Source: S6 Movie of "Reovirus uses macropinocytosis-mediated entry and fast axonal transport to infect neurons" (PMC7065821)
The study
The authors grow primary neurons from rat embryos, some in microfluidic devices that keep cell bodies (soma) and axon ends in separate fluid compartments. They add fluorescently labelled reovirus, a non-enveloped virus, and use live imaging and inhibitors to study how it enters neurons, moves and comes apart.

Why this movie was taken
Reovirus disassembly depends on proteases that need acidic pH, so the authors looked at virus and acidic organelles together in different parts of the neuron. Here a single dorsal root ganglion neuron soma is filmed, in the somal compartment, 3.5 h after virus was added to the axonal compartment only. Green: Alexa Fluor 488-labelled virions of strain T3SA+. Red: LysoTracker, a dye marking acidic organelles, added for 20 min before imaging. Overlap of green and red appears yellow. One panel, live confocal imaging, no inhibitor mentioned. The printed clock runs from 0.0 to 12.8 s over 50 frames, about 0.26 s apart. Scale bar 5 µm.

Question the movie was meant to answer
How are virus particles and acidic organelles distributed in the soma relative to each other, and how do they behave over time?

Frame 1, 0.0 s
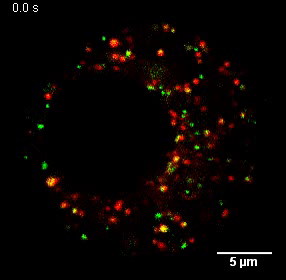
A sensory neuron's cell body is holding virus that entered through its distant axon. Because virions were added only to the axonal compartment, those in this soma 3.5 h later most likely came by retrograde transport, in which dynein usually pulls endosomes along microtubules. The organelle-free region about 10 µm across is probably the nucleus, with vesicles crowded into the surrounding cytoplasm, most densely where it is widest.

LysoTracker accumulates where proton pumps have acidified the lumen, mainly in late endosomes and lysosomes. In other cells, acid-dependent cathepsins there strip reovirus's outer capsid, letting the core reach the cytosol. The movie asks whether virus in the soma occupies such compartments, and whether the two move together.

At the start, the virus is already split between environments. Some virion puncta overlap LysoTracker, including large organelles near the nuclear edge and in the peripheral cytoplasm, consistent with virus inside acidic lumens. Others lack detectable LysoTracker, probably in carriers that are not yet, or only weakly, acidic. Many acidic organelles carry no detectable virus. Some pairs merely touch, and at this resolution neighbours can look merged, so shared movement will be the better test. Overlap shows access to acid, not uncoating, since the dye labels capsid protein whether or not it is intact.

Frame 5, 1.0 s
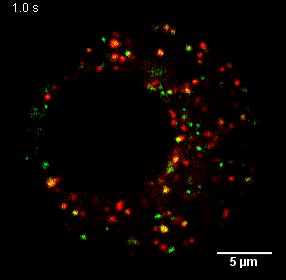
Two populations of virus now begin to separate by behaviour. Some virions without detectable LysoTracker travel as if motor-driven. Near the cell's edge, one runs about 1.2 µm in a second, about 1 µm of it in the first half-second, then slows beside an acidic organelle. Its acidic neighbours barely move, so it rides a separate carrier, and a run that ends in contact does not show fusion. Another moves about 1.2 µm outward, away from the nucleus. Having reached the soma, virus is therefore not simply carried inward; kinesin, or dynein on differently oriented microtubules, could explain this.

In the wide cytoplasm, one virion that overlapped an acidic organelle visibly leaves it. It slides off after about 0.3 s and lies almost 1 µm further inward by 1.0 s, while the acidic organelle stays and keeps its LysoTracker. That overlap was therefore probably a separate carrier resting against or over the organelle, not virus inside it.

Most virus-bearing acidic organelles stay nearly in place. One near the nuclear edge shifts about 0.25 µm with both signals together, supporting shared containment. Acidic organelles can also travel, however: at the cell margin a virus-free one moves about 0.9 µm in the same second.

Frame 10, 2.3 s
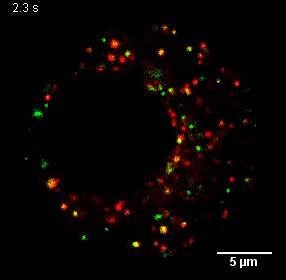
The virion that was already heading outward, without detectable LysoTracker, continues as a long run through the outer cytoplasm, almost certainly along a microtubule. It covers about 2.4 µm more in 1.3 s, first outward and then roughly parallel to the cell edge, making about 3.7 µm since the movie began. It starts at about 1.2 µm/s, then passes an acidic organelle in its fastest quarter-second (nearly 1 µm) and keeps going at above 2 µm/s. That organelle hardly moves and gains no lasting virus signal, so passing close by did not deliver virus to it. The lasting acceleration could mean release from a tether or a switch of motor or track.

Near another part of the rim, virus and LysoTracker brighten and sharpen together within half a second, then stay paired. Most likely one virus-bearing acidic organelle drifted into focus, since delivery or acidification should change one signal first. A smaller carrier with virus and weak LysoTracker appears the same way in the outer cytoplasm at about 1.3 s. Across the narrow side of the soma, a LysoTracker-free virus cluster sharpens similarly. Most other virus-bearing acidic organelles only jiggle, perhaps tethered or confined by crowding.

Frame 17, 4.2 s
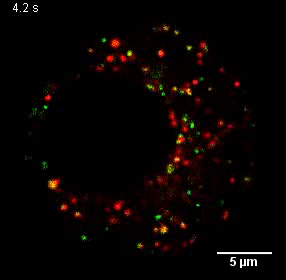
The virus carrier that made the long run, without detectable LysoTracker, now changes course and turns back into the cell. It curves along the outer cytoplasm for about 1.2 µm, slows for about a quarter-second beside a faint, stationary virus spot, then leaves that spot behind and runs inward, reaching a point about 2 µm away by 4.2 s. Its signal dims on the way but can be followed in every frame, so one carrier going slightly out of focus is the simplest reading. It probably met a microtubule crossing and took another track. It still shows no clear LysoTracker, so the run has not visibly brought virus to acid.

Loaded acidic carriers are mostly more confined, but not all. In the outer cytoplasm, the small carrier holding virus and weak LysoTracker moves about 1 µm inward in these two seconds with both signals together, which supports shared containment and shows that virus with some acid can also travel. Another loaded organelle near the cell edge only creeps about 0.4 µm. At the nuclear edge, a virus spot shifts around its acidic neighbour instead of keeping a fixed overlap, so these may be adjoining compartments jostling.

On the narrow side, the acid-free virus cluster blurs and fades while neighbours stay sharp, probably by leaving focus rather than uncoating.

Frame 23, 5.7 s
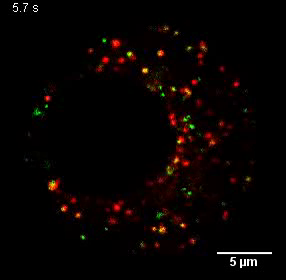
The inward-moving virion, most likely the carrier from the earlier long run, continues toward the nucleus. It covers about 1.3 µm in half a second, fast enough to need a motor. Counting from its outward leg, this carrier has travelled roughly 8 µm, out and back, in under 5 s. It then merges with a nearly stationary virus spot, and by 5.7 s two separate spots lie there, one just further inward. The carrier may have slipped past or stopped short, since identical labels hide which is which. Neither spot has clear LysoTracker, so the run ends beside more virus outside strongly acidic organelles.

In the outer cytoplasm, the small carrier with virus and weak LysoTracker reverses, moving about 0.6 µm back outward before both signals vanish together by 5.7 s. Its two signals kept together through a turn, which fits one compartment; a change of motor or track could explain the reversal.

At the nuclear edge, virus and LysoTracker brighten together within a quarter-second and stay matched, again suggesting an acidic compartment carrying virus into focus. Nearby, two virus-free acidic organelles shift 0.3–0.4 µm, so confinement is not limited to loaded ones.

On the narrow side, one blurred acid-free virus cluster regains much of its brightness by 5.5 s, supporting focal drift rather than disassembly; another, beside the large acidic organelle, fades.

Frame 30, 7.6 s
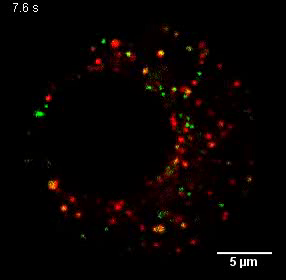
Over these two seconds, virus and acidic organelles mostly rearrange locally, and close contacts prove reversible. At the nuclear edge, a virus spot that overlapped an acidic organelle slides about 0.5 µm along it and separates, leaving the organelle bright. This strengthens the reading of adjoining compartments, although the departing spot keeps weak LysoTracker signal and may itself be mildly acidic. Elsewhere, a second LysoTracker-free virus spot comes into view at about 6.3 s, roughly 0.7 µm from one that rests beside an acidic organelle. The two coexist for about a second, the resting one fades, and the newcomer sharpens without approaching the organelle. Two carriers moving through focus explain this best, though one stretched carrier shifting its virus outward is possible.

In the wide cytoplasm, a two-lobed acid-free virus cluster opens into separate spots, so it probably held several virions in independent carriers.

Conversely, two virus-bearing acidic organelles close together into one elongated body containing both signals. They may have docked or begun fusing, but could simply be pressed together. Near the nucleus, a virus-free acidic organelle creeps about 0.7 µm, far slower than the earlier virus runs.

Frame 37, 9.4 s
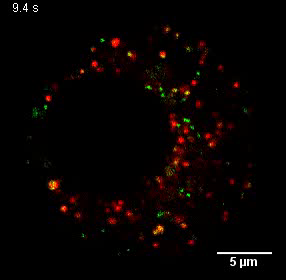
The virus population is still mostly shuffling locally, with no long run to follow. Beside the nucleus, LysoTracker-free virions regroup: two spots draw together into one elongated body by about 8.9 s, while another virus spot comes to lie against an acidic organelle at the nuclear edge. Further out in the wide cytoplasm, an acidic organelle brightens against one of the two virus spots seen since 5.7 s, partly overlapping it at 8.6–8.9 s. LysoTracker then dims again by 9.4 s while the virus stays bright, so even close overlap has not visibly moved this virus into acid. An organelle passing through focus beside it is the simplest cause.

The paired virus-bearing acidic organelles in the wide cytoplasm are pressed closest at 8.1–8.6 s, when their LysoTracker signals cannot be separated. They then tilt and begin to show two lobes again, supporting contact over completed fusion. In another loaded organelle, virus shifts from one side to the other while the acidic body moves only about 0.2 µm. The virus may be moving inside, the organelle may be turning, or an overlying carrier may be sliding past.

Near the nuclear edge, one virus-bearing acidic organelle fades in both signals, virus slightly first, and the narrow-side cluster blurs again. Departure from focus explains both better than uncoating.

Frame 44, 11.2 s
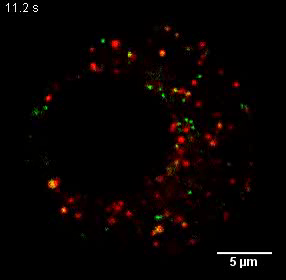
A virus carrier breaks away on a fast run after several seconds of local shuffling. In the wide cytoplasm, one of the two neighbouring virions seen since 5.7 s leaves just after 9.4 s, having only recently overlapped an acidic organelle. It covers about 1.5 µm in 0.8 s, accelerating to above 2 µm/s, along the nuclear edge and slightly outward, then disappears after 10.2 s. This is motor-like travel with little LysoTracker, so it most likely ran out of focus; it did not come apart where it sat. Its partner stays, dimming slightly and recovering. A virion can thus rest beside acid for seconds and still depart without entering it.

Other contacts also prove reversible. Beside the nucleus, the elongated LysoTracker-free body resolves by about 10.4 s into two virions roughly 0.4 µm apart, so the earlier approach was transient contact or crowding rather than fusion. The paired virus-bearing acidic organelles keep two lobes, now about 0.6 µm apart. By 11.2 s one is rich in virus and the other mostly LysoTracker, which argues against mixed contents, although tilting through focus could contribute. At the nuclear edge, a virus spot with weak LysoTracker stands more clearly apart from its acidic neighbour.

Nearer the cell edge, virus and LysoTracker brighten together in one organelle, while at the far nuclear edge both disappear from another. Shared movement through focus explains both.

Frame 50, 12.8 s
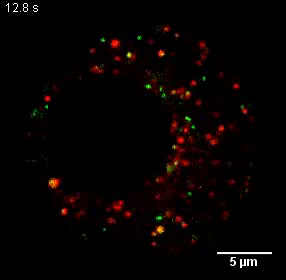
Virus and acidic organelles end the movie still partly segregated, with no convincing transfer of virus into acid. Near the cell edge, LysoTracker brightens beside virus from about 11.7 s, but its centre stays about 0.4 µm away. An acidic organelle moving into focus explains this better than the carrier acidifying, which should put both signals in one place. Another LysoTracker-free virion, already about 0.8 µm from its nearest acidic organelle, moves about 0.4 µm further outward, mostly after 12.0 s.

Beside the nucleus, the two virions that had separated rejoin as one elongated spot by about 12.0 s. Repeated approach suggests a shared tether or crowded pocket, or one flexible or turning carrier holding both.

The paired virus-bearing acidic organelles now come apart. By 11.8 s their centres are about 0.75 µm apart, much as before they met, with a dark gap in both signals. Their contact was therefore reversible, not completed fusion; a brief partial exchange cannot be excluded. The smaller one shows virus again, so the earlier contrast in content was probably partly due to focus.

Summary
A sensory neuron's cell body holds virus added only at its axon, most likely delivered by retrograde transport. At 0.0 s, virions already occupy two environments: some overlap LysoTracker, consistent with virus in late endosomes or lysosomes, while others ride carriers without detectable acid. The fastest runs belong to the second group. One carrier travels outward and parallel to the cell edge for almost 5 µm by 2.9 s, passes an acidic organelle without delivering virus, slows briefly, then turns inward and reaches other acid-free virus by 4.7 s. That is roughly 8 µm in under 5 s, so almost certainly motor-driven. Virus-bearing acidic organelles mostly jiggle or creep, though one carrier with virus and weak LysoTracker moves about 1 µm inward and turns back between 2.3 and 5.5 s. From 5.7 s, motion is mainly local until an acid-free virion that had rested beside an acidic organelle runs 1.5 µm at 9.4–10.2 s. Two loaded acidic organelles press together at about 8 s and come apart again by 11.8 s. Total virus signal falls by about 40% and LysoTracker by about 20%, while at least one steady virion barely dims; focal drift and bleaching probably explain this. The movie shows no convincing delivery into acid and cannot show uncoating, since the label marks capsid protein.

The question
The movie answers this partly. Virus and acidic organelles intermingle around the nucleus as three populations: virus with LysoTracker, virus without it, and acidic organelles without detectable virus. All are present at 0.0 s and still at 12.8 s. Shared movement, including through a reversal at about 4.2 s, and the large loaded organelle on the narrow side, present throughout, support true containment. Most members of all three populations behave alike, shifting only about 0.1 µm in a second; acid-free virus stands out by a few exceptional runs. Separations at 0.3–1.0, 5.7–7.6 and 9.4–10.2 s show that overlap or contact need not mean delivery. Unresolved are the proportions, weak acidity below detection, and whether acid-free virus later acidifies: this is one optical plane of one cell for 13 s.

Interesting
1. The fastest virus runs involve acid-free carriers, yet acidic compartments are not immobile: a virus-free acidic organelle moves about 0.9 µm in the first second, and another creeps about 2 µm along the nuclear edge between 0.0 and 9.4 s. Acidification may accompany tethering or a motor change. Confidence in that link is low, because few runs were seen and typical movements do not differ. Tracking many carriers with Rab5, Rab7 and LAMP1 markers, with and without dynein or kinesin inhibition, would test it.

2. A virus-rich body with weak LysoTracker persists at the nuclear edge, at times ring-like (5.7 s). It could be a maturing endosome holding several virions, or unresolved neighbours. Confidence is low. Virions carrying both pH-sensitive and pH-insensitive dyes, with super-resolution or correlative electron microscopy, would separate these.

3. Two acid-free virions beside the nucleus join by 8.9 s, part by 10.4 s and rejoin by 12.0 s. A tether, a crowded pocket or one flexible carrier could explain this. Confidence is high in the motion, low in the cause. Fast volumetric imaging with membrane and endoplasmic reticulum markers, plus two-colour virus, would help.

